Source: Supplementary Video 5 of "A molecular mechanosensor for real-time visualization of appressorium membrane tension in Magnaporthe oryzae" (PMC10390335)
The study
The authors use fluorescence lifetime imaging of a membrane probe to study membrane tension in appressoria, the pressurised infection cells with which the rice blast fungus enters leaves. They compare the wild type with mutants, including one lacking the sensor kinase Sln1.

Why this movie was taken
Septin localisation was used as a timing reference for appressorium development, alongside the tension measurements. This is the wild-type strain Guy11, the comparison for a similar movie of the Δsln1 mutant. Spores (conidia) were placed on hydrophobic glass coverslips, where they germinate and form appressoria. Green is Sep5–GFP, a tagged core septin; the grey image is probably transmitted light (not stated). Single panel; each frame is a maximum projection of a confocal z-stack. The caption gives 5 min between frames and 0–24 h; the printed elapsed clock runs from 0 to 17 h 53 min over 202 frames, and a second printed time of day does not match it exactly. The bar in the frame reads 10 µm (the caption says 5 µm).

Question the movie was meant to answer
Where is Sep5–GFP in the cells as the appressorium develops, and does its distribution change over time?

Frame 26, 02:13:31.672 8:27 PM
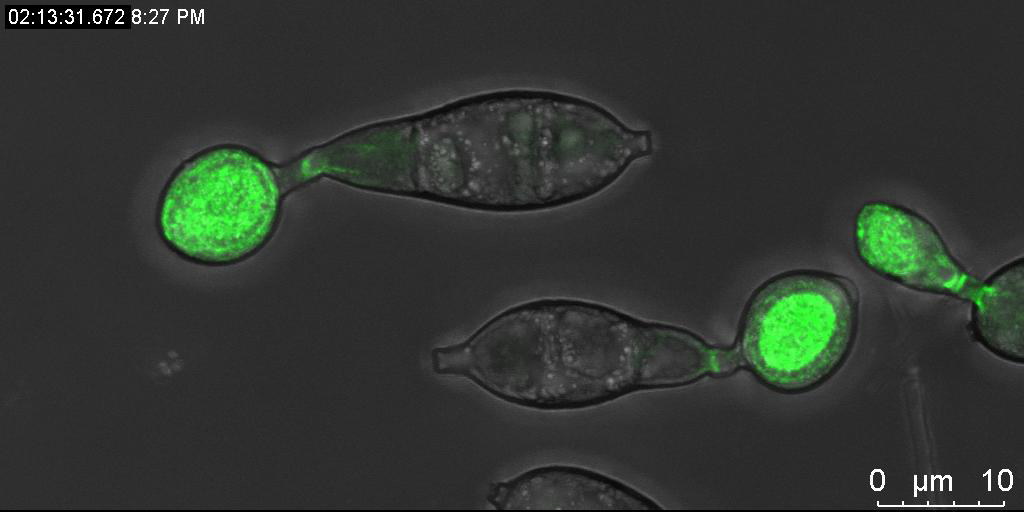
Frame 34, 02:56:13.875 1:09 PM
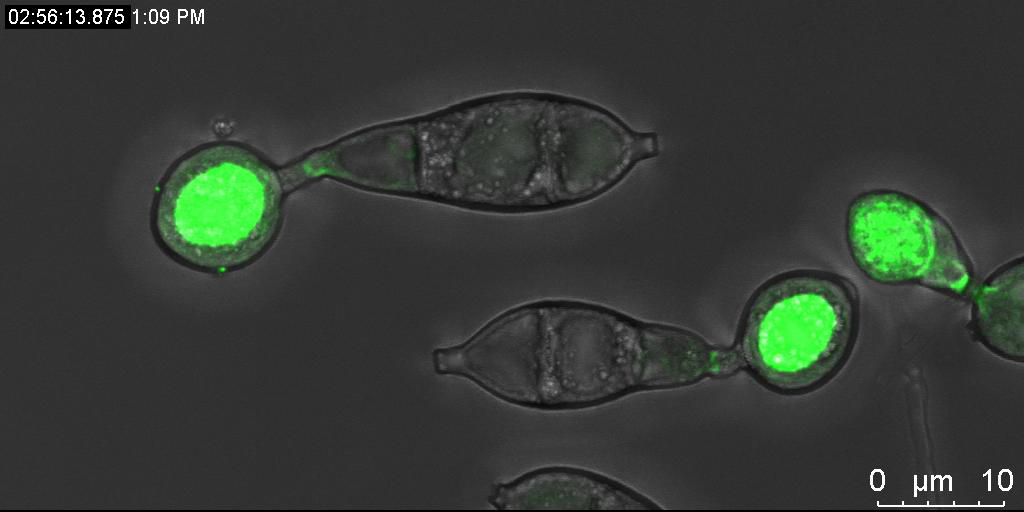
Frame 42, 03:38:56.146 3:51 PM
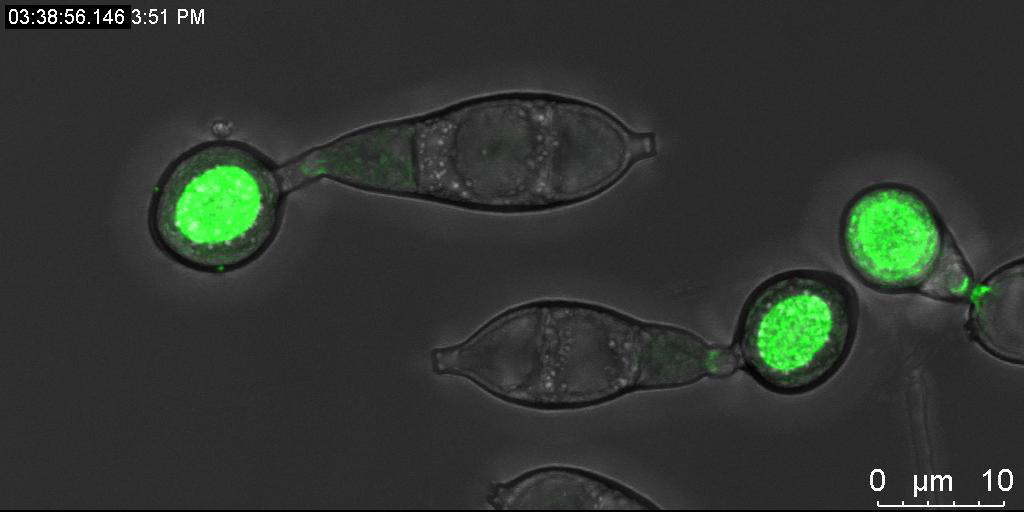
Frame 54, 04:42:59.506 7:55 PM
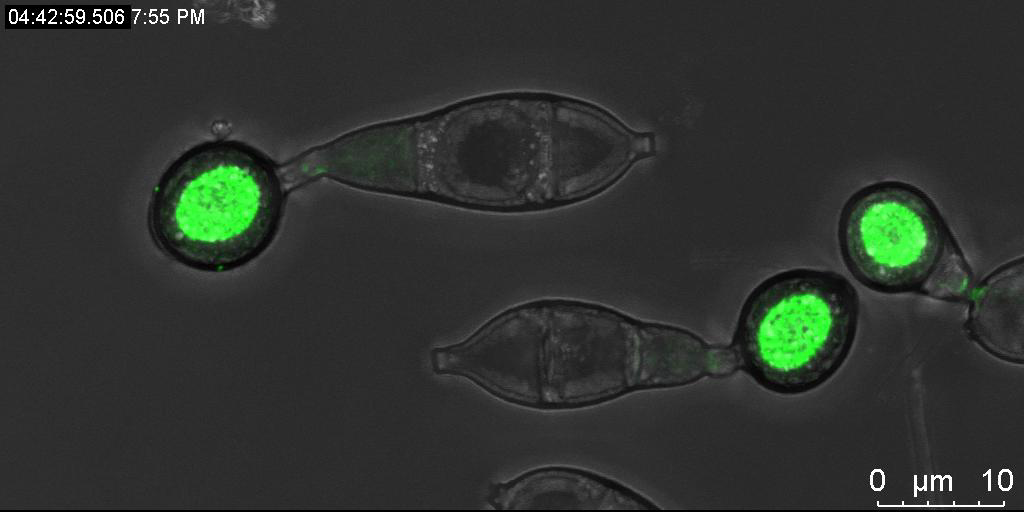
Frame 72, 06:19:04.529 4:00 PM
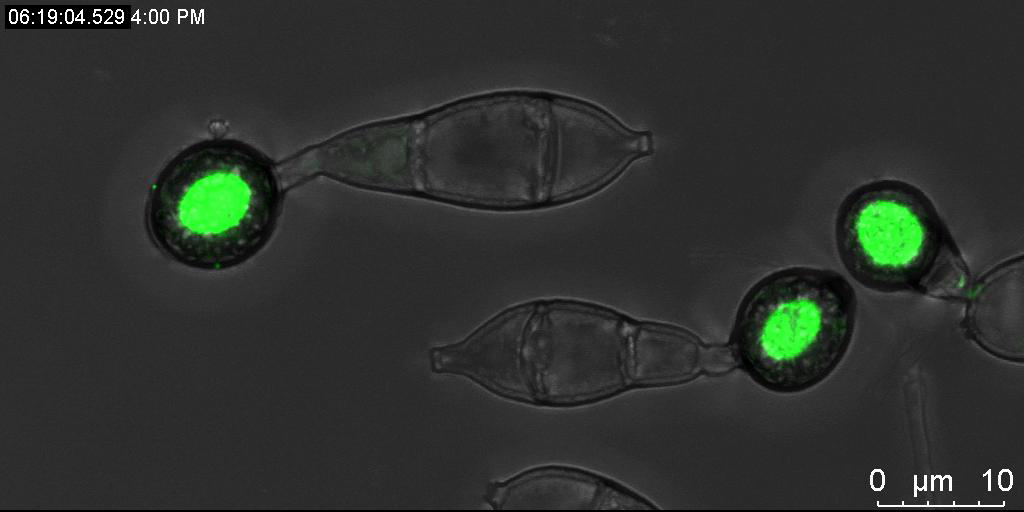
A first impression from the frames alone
Early steps keep nearly fixed lags between cells, but ring opening does not. Seen: the youngest cell gathers its disc about 1.8 h after the lower cell (about 4 h versus 2 h 13 min). It then contracts and starts to thin only about 1.3-2 h behind. Its clear ring, however, matches the oldest cell's only by about 17 h, roughly 8 h after the lower cell's distinct gap at 8 h 40 min. Inference: gathering, contraction and first thinning may follow a shared timer, while central clearing waits on a cell-specific condition such as turgor, cell size or supply from the spore. From other work, Sln1 is linked to turgor sensing, and opening is the step missing in the single companion mutant cell. Only three cells are available.

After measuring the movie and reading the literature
One septin ring opens faster, none notably late
In three neighbouring rice-blast infection cells the septin disc gathers, shrinks and begins to thin on nearly the same schedule, and the cells then drift one to two hours apart as the ring hollows, mainly because one cell hollows fast rather than because the youngest waits eight hours.

What cannot be tested comes first: there are three wild-type cells in one movie, no second wild-type movie, no pressure readout and no z-slices. No cause can be assigned.

Before piercing a leaf, the blast appressorium lays septins down as a basal disc, shrinks it and hollows it into a ring. The first reader proposed fixed lags between cells early on, but a ring opening about 8 h late in the youngest cell, suggesting a separate trigger such as turgor.

The early part holds in 3 of 3 cells. Gathering occurs at 2.76, 2.40 and 3.83 h (left, lower, youngest) and half-contraction at 5.96, 5.34 and 6.9 h. The interval between them differs by a median of 0.27 h among cells over 21 criteria, although four gave 1.25-1.6 h. First thinning follows contraction by 1.2-1.3 h in every cell, spread 0.18 h.

The late part is right in direction and much too large. By one criterion, half-clearing falls at 9.25, 7.3 and 10.0 h, so the youngest trails the lower cell by 2.4-2.8 h and the left by 0.4-1.2 h. Its gap is visible by 10-11 h. The 8 h figure set a first gap in one cell against a finished ring in another. A fixed hole area does return 7.3 h, but this cell's patch is smaller, and the late step coincides with a brightness jump in all three cells near 17 h.

What remains is that the spread grows to 1.33 h at half and 1.96 h at 75% clearing. One cell of three, the lower, is fast: 2.0 h from contraction to half-clearing against 3.3 and 3.0 h. The youngest is slowest only later. Artificial clipping at moderate gain leaves the half-clearing lags nearly unchanged (2.9-3.0 h); severe clipping stretches them to 3.9 h and moves onset times by up to 1.5 h, so onset synchrony is the less secure part.

The single Δsln1 cell gathers and shrinks, dims slightly in the middle and ends solid. It agrees with the paper, and its shallow dip warns that partial thinning is not a ring.

The source paper gives the sequence, an 8-10 h commitment point and turgor dependence; its tension plots contain no septin timing. The nearest paper opened describes disc contraction and turgor-dependent remodelling with averaged curves. Left over is a small observation in three cells: variation in hollowing rate. Many cells, unsaturated stacks and an osmotic shift would test it.

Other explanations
1. Unequal criteria made most of the 8 h lag (about 90%). For: matched criteria give 2.4-2.8 h at half-clearing; gap visible by about 10.5 h. Against: absolute hole area does give 7.3 h, and the matched lag still grows to 3.3-4.1 h at 75%.
2. A separate turgor or cell-specific gate on opening (about 15%). For: published turgor dependence; 1 of 1 Δsln1 cell does not open. Against: thinning begins at a fixed delay in 3 of 3 cells; opening speed does not follow cell size; a crude wall-darkness proxy reaches 0.6 in left and lower at 5.69 and 5.87 h although half-clearing differs by 2 h, and it is late in the youngest (10.05 h), which fits either way. Decisive tests (osmotic shift, pressure readout) cannot be run here.
3. Saturation. Tested by multiplying and clipping the signal: gain 1.25-1.5 (34-75% clipped) moves half-clearing by at most 0.55 h and keeps the youngest-lower lag at 2.9-3.0 h and youngest-left at 0.8-1.0 h. Against my reading: gain 2 (80-86% clipped) raises these to 3.9 and 1.7 h, and onset times move by up to 1.5 h, so the onset synchrony is less secure than the half-clearing times. It cannot restore already clipped data. About 20% that saturation changes the conclusion.
4. Dome septin in the projection (about 10%): cannot be tested without z-slices; final centre/rim is 0.17-0.24 in all three.
5. Common focus or display jumps at 10 and 17 h: real; they affect the late 'match' only.

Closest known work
Nearest opened: PMC10881174 (Tea4, Mol Biol Cell 2023). Same: septin disks expand, contract and become rings; remodelling follows a turgor threshold and an F-actin ring; septin volume (mean ± s.d.) and normalised septin diameter are plotted over time. Differs: no stepwise lag comparison between individual cells in the passages read. Left as new: only that, in 3 cells, spread is small up to first thinning and grows during clearing.
Dulal 2021 (turgor-dependent disc-to-ring remodelling), Dulal 2020 and Ryder 2019 are cited there; title searches for the Dulal papers did not return them, and none was opened, so they may already contain such variation.
PMC11808454 (opened): review of turgor-dependent septin re-polarisation; no single-cell timing in the passages read.
PMC6325701 (opened): Sep5-GFP ring in wild type, mislocalised in Δsmo1; no dynamics in the passage read.
PMC10390335: source paper, opened.

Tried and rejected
- Opening at 17 h in the youngest: gap visible from about 10 h.
- Absolute hole area as lag measure: gives 7.3 h but is confounded by patch size and the 17 h jump.
- Patch-area peak as gathering time: noisy and threshold-sensitive.
- Whole-curve centre/rim shift: 2.8 h (lower to youngest) and 1.2 h (left to youngest), poor fit for the lower cell (rms 0.10).
- Fixed hole mask: half-clearing 9.16 / 7.56 / 10.23 h, agreeing.
- Cell size and wall darkness: no clear match; the proxy is crude and its plot failed before finishing.
- Δsln1 control: centre/rim dips to about 0.64 at 7.5-8 h and 0.68 at 20.9 h with no hole, so a shallow dip in centre/rim is not a ring, which weakens onset timing more than half-clearing timing.
- Repeated frames: frame differences never reach zero.

